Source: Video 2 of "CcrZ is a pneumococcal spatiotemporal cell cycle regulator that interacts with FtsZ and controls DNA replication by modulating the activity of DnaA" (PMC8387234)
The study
The authors investigate CcrZ, a protein of previously unknown function found in the bacterium Streptococcus pneumoniae and in most Firmicutes. They use depletion and deletion strains, fluorescent fusions and genetics to ask what it does in growing cells, including whether it has a part in cell division or chromosome replication.

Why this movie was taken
It is part of the basic description of where CcrZ is in live cells, alongside still images and super-resolution imaging. Live S. pneumoniae, not depleted of CcrZ, carry a functional fusion of green fluorescent protein to the N terminus of CcrZ (label in the frame: msfGFP-CcrZ), inserted at the native locus. Green shows the fusion protein; grey is phase contrast, in which the cell bodies look dark. Single panel, overlay of the two channels. Cells grow at 30 °C, on a polyacrylamide pad with growth medium according to the general methods. One image every 10 min; the printed clock runs from 00:00 to 02:20, read as hours:minutes. Images are repeated in the file, so many successive frames may be identical. Scale bar 3 µm.

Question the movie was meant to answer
Where in the cell is CcrZ, and does its position change over time as cells grow and divide?

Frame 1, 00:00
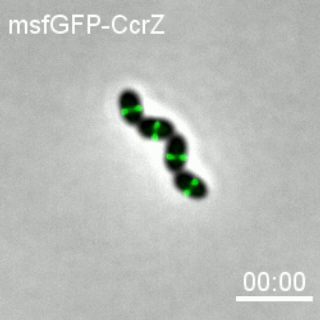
Streptococcus pneumoniae is an ovoid coccus that divides in successive parallel planes, so daughters that stay attached form chains like this one of four cells. In pneumococcus, FtsZ is known to assemble a ring at the cell equator, where MapZ marks the site. The ring organises the enzymes that insert new wall, both to elongate the cell and to build the septum. During division FtsZ moves to the equators of the future daughters. The chromosome is copied and segregated in the same small space, with the origin near midcell in newborn cells, so a protein at this site could serve division, replication or both.

msfGFP-CcrZ is concentrated in one transverse band per cell, at midcell, with only faint signal elsewhere. Each band is brightest where it meets the two cell edges, as expected for a ring under the membrane viewed side-on. The narrow junctions between cells, left by earlier divisions, carry no obvious CcrZ. The cells show no clear constriction at the bands but are about 1.5 µm long and 0.8 µm wide, so they are probably well into elongation, with CcrZ already at the next division site. The movie will test whether CcrZ stays at a closing septum or moves to the new equators, and when.

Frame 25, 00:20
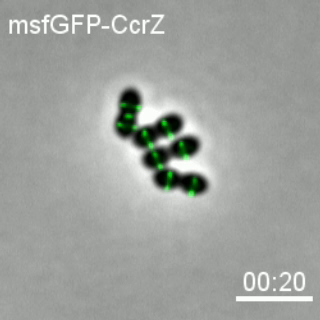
CcrZ leaves the closing septum and takes up position at the equators of both future daughters before division is complete. By 00:10 the cells have elongated. In the lower three, the main msfGFP-CcrZ band has narrowed, as a ring on an ingrowing septum would, and fainter signal has appeared beside it; across the chain the main band's share of each cell's signal falls from about three quarters to little over half. By 00:20 these three are deeply constricted pairs, with a band across each daughter and none at the junction. The top cell lags and shows the intermediate state: a short band at the constricting septum between two wider bands at the new equators.

This is the order known for FtsZ in pneumococcus, which passes through the same three-band stage, while MapZ rings mark the new sites and move apart as wall is inserted between them (PMC6386697). CcrZ probably follows FtsZ, though FtsZ is not labelled here, and old molecules moving cannot be told from new ones being recruited.

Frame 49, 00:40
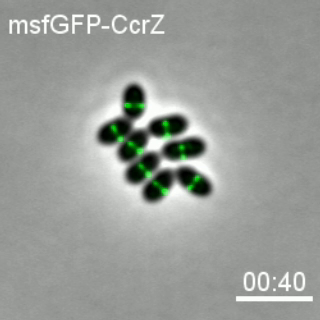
CcrZ now stays at the equator while the newborn cells elongate, so its move is confined to a short phase around division. The lagging top pair completes the sequence by 00:30: the septal band is gone and each daughter keeps one msfGFP-CcrZ band. From 00:30 to 00:40 all eight cells lengthen, from about 1.2 to 1.5 µm, with no gain in width, each still with a single main band. Pneumococcus is known to insert wall at midcell, so the cells probably lengthen on either side of the CcrZ zone. The bands remain close to the middle of each cell, so the two halves grow about equally around CcrZ. They also reorient with their cells as sisters pivot at their junctions.

In the longest cells, on the outer side of the cluster, the two edge spots have drawn closer together. CcrZ is probably starting to follow the next septum inward, although their outlines barely constrict. The top cell's band remains wide, so it still lags.

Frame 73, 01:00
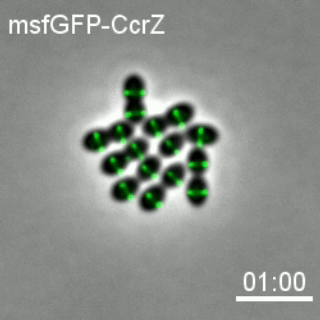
CcrZ completes a second round of relocation, so its move to the new equators recurs with each division. At 00:50 most cells carry a shortened msfGFP-CcrZ band at the constricting septum, with weaker signal beginning in one or both daughter halves. The most advanced cell, on the outer side, keeps only a small septal spot between two equatorial bands, as if the last CcrZ leaves a nearly closed ring. By 01:00 there are sixteen cell bodies, each with one band, and at most a faint spot at a junction.

The top cell goes from a single band to two within ten minutes, and its halves are still broadly joined. CcrZ therefore leaves well before the daughters are fully pinched apart, probably moving with FtsZ rather than staying with the late wall-closing enzymes. Successive relocations are about 40 minutes apart, with first signs at 00:10 and 00:50, close to the 45 to 50 minutes the colony takes to double its area here. This ties CcrZ to the cell cycle but does not separate a division role from a replication role.

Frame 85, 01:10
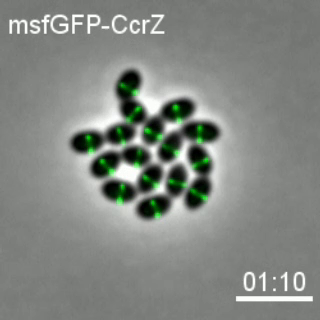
The sixteen newborn cells are in the growth phase of their third cycle in the movie, and CcrZ stays at the equator while they elongate. No cell starts a new division between 01:00 and 01:10. The cells lengthen, from about 1.1 to 1.2 µm, with little change in width, and each keeps one msfGFP-CcrZ band spanning most of its width, with little sign of the next constriction. The bands keep close to the cell centre as the cells lengthen, typically within a tenth of the half-length, so new wall is probably being added about equally to the two halves on either side of CcrZ.

The late top pair tests when CcrZ is needed. Its halves, broadly joined at 01:00, are now deeply pinched with no CcrZ visible at their junction, and the faint junction spot elsewhere has gone. Final septum closure therefore proceeds without detectable CcrZ, supporting its early departure. Sisters pivot at their narrow junctions, probably pushed by growing neighbours, and their bands turn with them.

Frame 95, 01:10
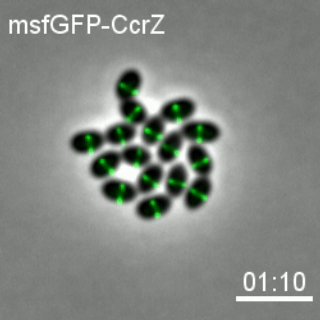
The cells show no further growth, division or CcrZ movement here: the clock stays at 01:10 and the same image is repeated, so this stillness says nothing about how long CcrZ stays at the equator. All sixteen cells still carry one msfGFP-CcrZ band across the middle, with no visible CcrZ at the junctions between sisters. The paired edge spots still fit a ring under the membrane, although a side view alone cannot rule out a disc or patches.

In most cells the band is displaced about 0.1 µm the same way whatever the cell's orientation, and one edge spot often lies at or just beyond the cell outline, so the two channels are probably slightly misaligned. Allowing for that, the bands lie close to the centres of the cells. A small apparent shift of a band toward one pole is therefore no evidence for which half is growing; the switch from one band to two is too large to be affected.

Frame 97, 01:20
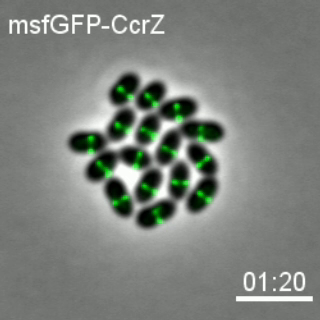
Most cells are now late in the elongation phase of this cycle, and CcrZ is beginning to follow the next septum inward. No cell divides and all sixteen keep one midcell msfGFP-CcrZ band, but the cells are longer and in many the two edge spots sit closer together, as a narrowing ring would look side-on. Outlines barely constrict yet, so the ring's narrowing is probably only starting.

Two long outer cells may be furthest along. In one, the band has dimmed and faint signal spreads into one daughter half; in the other, the band broadens at one end. This fits the first CcrZ leaving for a new equator, but without a distinct second band it is only a hint. The small inner cell lags.

The late top pair has probably folded from end-to-end to side-by-side, so its junction now acts as a loose hinge or has separated. The bands still lie across the reoriented cells, so CcrZ's position is set by each cell's own axis.

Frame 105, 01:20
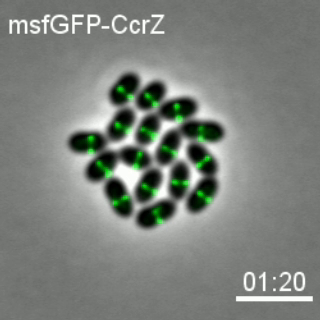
The cells show no growth, division or CcrZ movement here, because the clock stays at 01:20 and the same image is repeated. The stillness therefore says nothing about how long CcrZ stays at midcell. All sixteen cells still carry one transverse msfGFP-CcrZ band, and none has a distinct second band.

The long outer cell with the dimmed band deserves a more cautious reading than I gave it. Its faint signal is diffuse on one side of the band rather than gathered into a new one. That could mean some CcrZ is leaving the ring and passing through the cytoplasm before it is recruited to a new equator, but a ring tilted or slightly out of focus would also look dim and spread out. If this cell is truly ahead, it should be among the first to show bands at its daughters' equators in the next time point.

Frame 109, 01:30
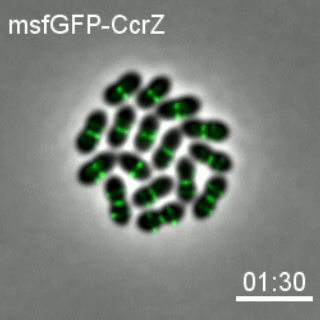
CcrZ is being handed over from the septum to the daughter equators for the third time, 40 minutes after the second handover was first seen, at 00:50. The sixteen cells have elongated and many now pinch at midcell, but none has completed division. In the lower and outer cells, a short msfGFP-CcrZ band on the constricting septum coexists with fainter, wider bands in the halves. The most advanced, at the bottom of the cluster, keeps only a small septal spot between two new bands. CcrZ therefore probably builds up at the new full-width sites while the old ring shrinks, rather than moving all at once.

The cell with the diffuse signal now has a new band in that same half, supporting early recruitment there, but it is not the furthest along. Several cells have a clearer band in one half, so sister sites may load at different times, although focus could contribute. The upper cells and small inner cell mostly keep one band, so the lineages are drifting out of step.

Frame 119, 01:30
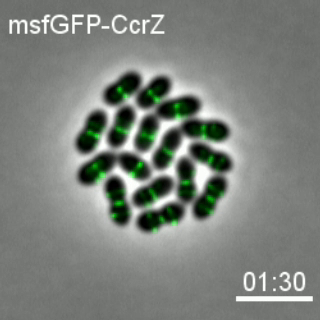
The cells show no growth, division or CcrZ movement here, because the clock stays at 01:30 and the same image is repeated. The stillness therefore says nothing about how long the handover from septum to new equators lasts.

The snapshot does hold several stages of the handover at once. Some upper cells still have a single msfGFP-CcrZ band, others add a faint band in one half, and the deeply pinched lower cells have a septal band between two new ones. In this series, new bands go with constriction, so each cell's own division progress, rather than a signal shared across the microcolony, probably times CcrZ's move.

In the cell I described as having diffuse signal, the new band is still faint and set in a haze, so it supports early recruitment only weakly. The next time point should show whether halves that now lack a band acquire one.

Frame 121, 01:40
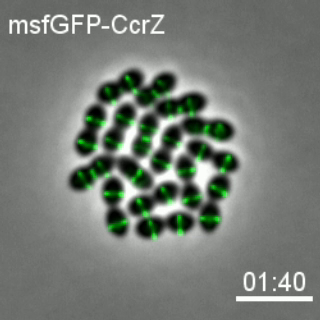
Most cells complete the third handover of CcrZ, and their daughters start the next cycle with the protein already at their equators. Ten of the sixteen are now deeply pinched pairs, with one msfGFP-CcrZ band per daughter and no clear septal band. Halves that lacked a band at 01:30 have acquired one, so unequal loading of sister sites was mostly temporary. The new bands have brightened as septal signal disappeared, consistent with transfer or fresh recruitment.

Five cells are still in transition. Several keep a short septal band between two equatorial ones, so old and new sites briefly share CcrZ. The small inner cell has lengthened but keeps one main band with a faint haze in one half, so the move probably awaits its own division progress.

The outer cell with the haze still has a strong septal band, a rounded patch in that half and no clear band in the other. It is a laggard, which weakens my suggestion of early recruitment; a tilted ring could explain the patch.

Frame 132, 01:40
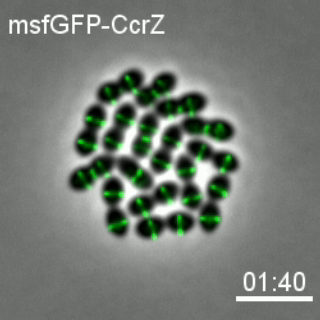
The cells show no growth, division or CcrZ movement here, because the clock stays at 01:40 and the same image is repeated. The stillness says nothing about how long CcrZ stays at either site.

The image still helps bound the handover. Most cells that had msfGFP-CcrZ at both the septum and the new equators at 01:30 now have it only at the new equators. If each was caught with both sites at only one time point, they coexist for less than about 20 minutes, but images every 10 minutes cannot time it more closely.

In the lagging outer cell, the rounded patch in one half looks more like an arch than an even haze, so a tilted ring already forming there is plausible. Its other half has only diffuse signal. The next time point should show whether both halves, and those of the small inner cell, gain clear bands.

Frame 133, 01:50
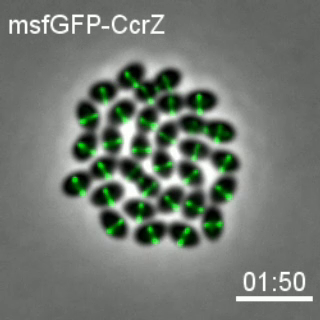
CcrZ's third handover is nearly complete, and almost all of the 32 cell bodies now carry one msfGFP-CcrZ band at their own equator. Most pairs that still shared CcrZ between septum and daughters at 01:40 have lost the septal band, while their equatorial bands have become clearer. The daughters that divided earlier are longer and keep a single full-width band, so they are back in the elongation phase.

The small inner cell makes the whole switch within ten minutes: it is now deeply pinched, with a band in each half and only a small septal spot. Its CcrZ moved when that cell constricted, after most others, which supports timing by each cell's own division cycle.

In the lagging outer pair, septal signal has shrunk. One half now has a fairly clear band where the arch was, supporting a forming ring there, while its sister has only broad, weak signal. Sister equators can therefore load unequally, although tilt or focus may exaggerate the difference.

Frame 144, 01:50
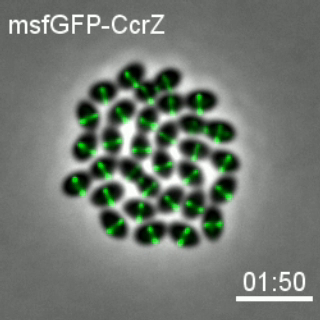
The cells show no growth, division or CcrZ movement here, because the clock stays at 01:50 and the same image is repeated. The stillness says nothing about how long the last septal CcrZ persists.

The image does suggest how the new sites fill. Three pairs keep a small msfGFP-CcrZ spot at their junction. In the small inner pair and the lagging outer pair, at least one daughter's equatorial band is dim or diffuse, whereas most longer cells, with no CcrZ at their junctions, have sharper bands with bright edge spots. The equatorial ring therefore probably assembles gradually, gaining CcrZ as the septum loses it and perhaps for some time after. The third pair, at the top of the cluster, weakens this a little, because both of its daughters already have clear bands beside the spot. Tilt or focus could also dim a band, especially in the outer pair, where the haze fills much of both halves. If loading is gradual, the dim bands should sharpen by the next time point and the junction spots should disappear.

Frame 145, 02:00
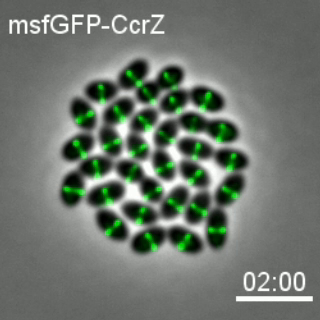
The daughter rings have finished taking over from the old septa, and the 32 cells are now in the elongation phase of the fourth cycle in the movie. No cell divides between 01:50 and 02:00. Most lengthen with little gain in width, and each keeps one msfGFP-CcrZ band.

The late pairs bear out the gradual-loading prediction. In the small inner pair the junction spot has gone, and the daughters, now more clearly separated, have sharper bands with distinct edge spots. The lagging outer pair has also lost its septal spot. One half has a bright band, while its sister's broad haze has gathered into a narrow but still dim one. Recruitment to the new equator therefore probably continues as the last septal CcrZ leaves, although focus may contribute to the remaining difference.

In several longer lower cells the edge spots are slightly closer together without clear constriction, perhaps the start of the next ring's narrowing.

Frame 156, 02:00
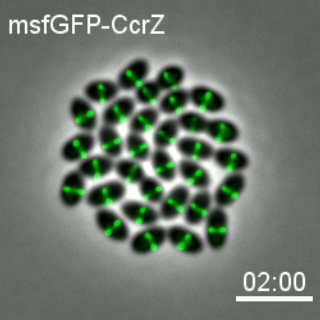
The cells show no growth, division or CcrZ movement here, because the clock stays at 02:00 and the same image is repeated. The stillness says nothing about how long CcrZ stays at the equator.

The image does speak to where the CcrZ in each new ring comes from. Four cells have become 32, yet nearly every cell still has a distinct msfGFP-CcrZ band. If the original molecules had only been shared out between daughters, each cell would hold about an eighth of the starting amount. The cells therefore probably make new CcrZ as they grow, so each handover likely mixes molecules released from the old septum with newly made ones. Brightness scaling could hide a modest decline.

In the lagging outer pair, the brighter band still has a haze on one side and its sister's band is dim, so tilt or unfinished assembly remains possible in both.

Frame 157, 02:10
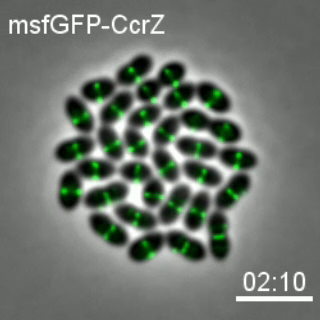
The fourth handover of CcrZ is beginning in the most advanced cells, while most of the 32 are still elongating with one midcell band. The outer cell at the lower edge shows it best. At 02:00 its msfGFP-CcrZ ring spanned the full width; now the cell is longer and pinched, the ring has shrunk to a short bright bar on the septum, and faint signal has appeared across both halves. A neighbour has a shortened band plus a new spot at the edge of one half. New sites are therefore again occupied before division finishes. The first signs come 40 minutes after those of the third handover.

Many other bands look thinner or dimmer. The brightest signal in the bands also dipped at 00:10, 00:50 and 01:30, as each earlier handover began, and then recovered, so narrowing rings and CcrZ spreading toward new sites explain the dimming better than bleaching, though focus may add to it. The small inner daughters, born late, keep full-width bands and lag.

In the lagging outer pair, the dim daughter's band has blurred back into haze with one edge spot, so its ring may not be fully gathered; tilt or focus probably contributes.

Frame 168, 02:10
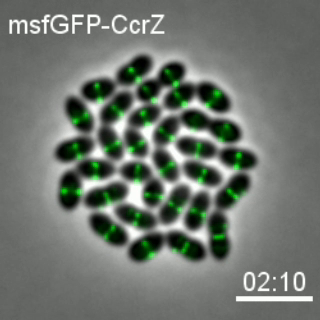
The cells show no growth, division or CcrZ movement here, because the clock stays at 02:10 and the same image is repeated. The stillness says nothing about how long the old septum and the new equators share CcrZ.

The snapshot again ties CcrZ's position to each cell's own progress through division. The shortest cells, such as the late-born inner daughters, carry an msfGFP-CcrZ band across their full width, while several of the longest have a shorter band that no longer reaches both edges. In the pinched outer cell, the septal bar is much brighter than the signal in either half. Most of its CcrZ is therefore probably still at the septum, with recruitment to the daughter equators only starting. If so, its new bands should brighten and its septal bar shrink or disappear by the next time point, and other long cells should begin the same switch.

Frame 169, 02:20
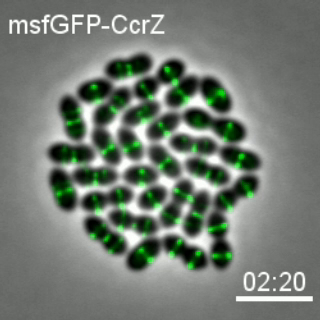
The fourth handover of CcrZ spreads through the microcolony, and the prediction for the pinched outer cell holds: its septal bar is gone, and its two daughters, now clearly separated, each carry a bright, full-width msfGFP-CcrZ band. Several lower cells go from a mainly septal band to a deeply pinched pair with one band per daughter within ten minutes, so once constriction is advanced the switch is fast. Others are caught midway, with a short septal band between fainter new ones. Late-born inner cells have lengthened but keep one full-width band, as expected if each cell's own division progress sets the timing.

In the lagging outer pair, one daughter's signal is still diffuse 20 to 30 minutes after its septal spot was lost, between 01:50 and 02:00. Slow loading now explains it poorly; a tilted or poorly formed ring is more likely.

CcrZ therefore tracks successive division sites, as FtsZ is known to. Position alone cannot say whether it serves division, replication or both.

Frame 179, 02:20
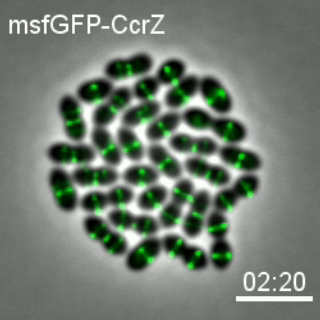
The cells show no growth, division or CcrZ movement here, because the clock stays at 02:20 and the same image is repeated. The stillness says nothing about how long the fourth handover lasts.

The image still holds the whole sequence side by side. Shorter cells have one full-width msfGFP-CcrZ band. Constricting cells, such as the pair at the lower outer edge, have a short septal band between two new ones. One deeply pinched inner pair keeps only a small junction spot between its daughters' bands. Another constricting cell has a strong septal bar but only haze in one half, so recruitment to sister equators again may not be simultaneous.

In many cells the edge spot on one side looks brighter, but it overlaps the bright phase halo and the channels are probably offset, so this is weak evidence for a lopsided ring.

CcrZ probably belongs to, or follows, the FtsZ-based division machinery; testing that requires FtsZ labelling or depletion.

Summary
Pneumococci divide in successive parallel planes, reusing midcell for wall growth, septum formation and the next division site. CcrZ occupies that site as a transverse band with bright ends, consistent with a ring under the membrane. Each newborn cell elongates with one equatorial band close to its centre. As the cell constricts, the band shortens on the septum, fainter bands appear at the future daughters' equators, and septal CcrZ then disappears.

Four cells at 00:00 relocated CcrZ by 00:20, except the late top cell, which finished by 00:30. Sixteen cells each had their own band by 01:00. The third handover was visible at 01:30 and mostly complete by 01:40 to 01:50, giving 32. The fourth began around 02:10 and was under way in many cells at 02:20, while late-born cells still kept one band.

First signs of each handover came at 00:10, 00:50, 01:30 and 02:10, about 40 minutes apart. Band brightness dipped each time; the first three dips recovered by the next image, and recovery from the fourth had begun at 02:20. Lineages drifted out of step, so each cell's own division progress probably times the move. This order, including the stage with three bands, matches that known for FtsZ (PMC6386697), which was not labelled here.

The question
The movie clearly shows that CcrZ sits at midcell and that its position changes with division. It stays at the equator through elongation, then passes from the constricting septum to the daughter equators before separation is complete. Single bands are clear at 00:00, 01:10 and 02:00; transitions are clearest at 00:20, 00:50, 01:30, 01:40 and 02:20.

Other details are answered only partly. Images every 10 minutes cannot time the handover closely, and a side view cannot prove a ring. The movie cannot show whether CcrZ follows FtsZ, whether old molecules move or new ones are recruited, or whether CcrZ serves division, replication or both. Other work describes pneumococcal CcrZ as binding FtsZ and linking division to the start of replication (PMC9135335).

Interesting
CcrZ leaves before daughters are fully pinched apart. At 01:00 the late top pair was broadly joined with a band in each half, and by 01:10 it was deeply pinched without visible septal CcrZ. CcrZ may act early in the cycle rather than in final closure. I am fairly confident of the early departure, less of its meaning. Faster imaging with FtsZ, a late septal wall enzyme and the replication origin labelled would order these events.

Bands persist through an eightfold rise in cell number, from 4 to 32, and total CcrZ signal rises about sevenfold over those two hours, so CcrZ is probably made continually. Moderate confidence, because display scaling could hide dilution. Photobleaching one septal band, or pulse-labelling a HaloTag fusion, would separate inherited from new molecules.

One outer pair had hazy, unequal bands from 01:40, and one daughter was still diffuse at 02:20. Its ring may be poorly assembled, delaying division. Low confidence: it is one pair, and tilt or focus could explain it. Three-dimensional imaging with FtsZ and longer lineage tracking would test this.

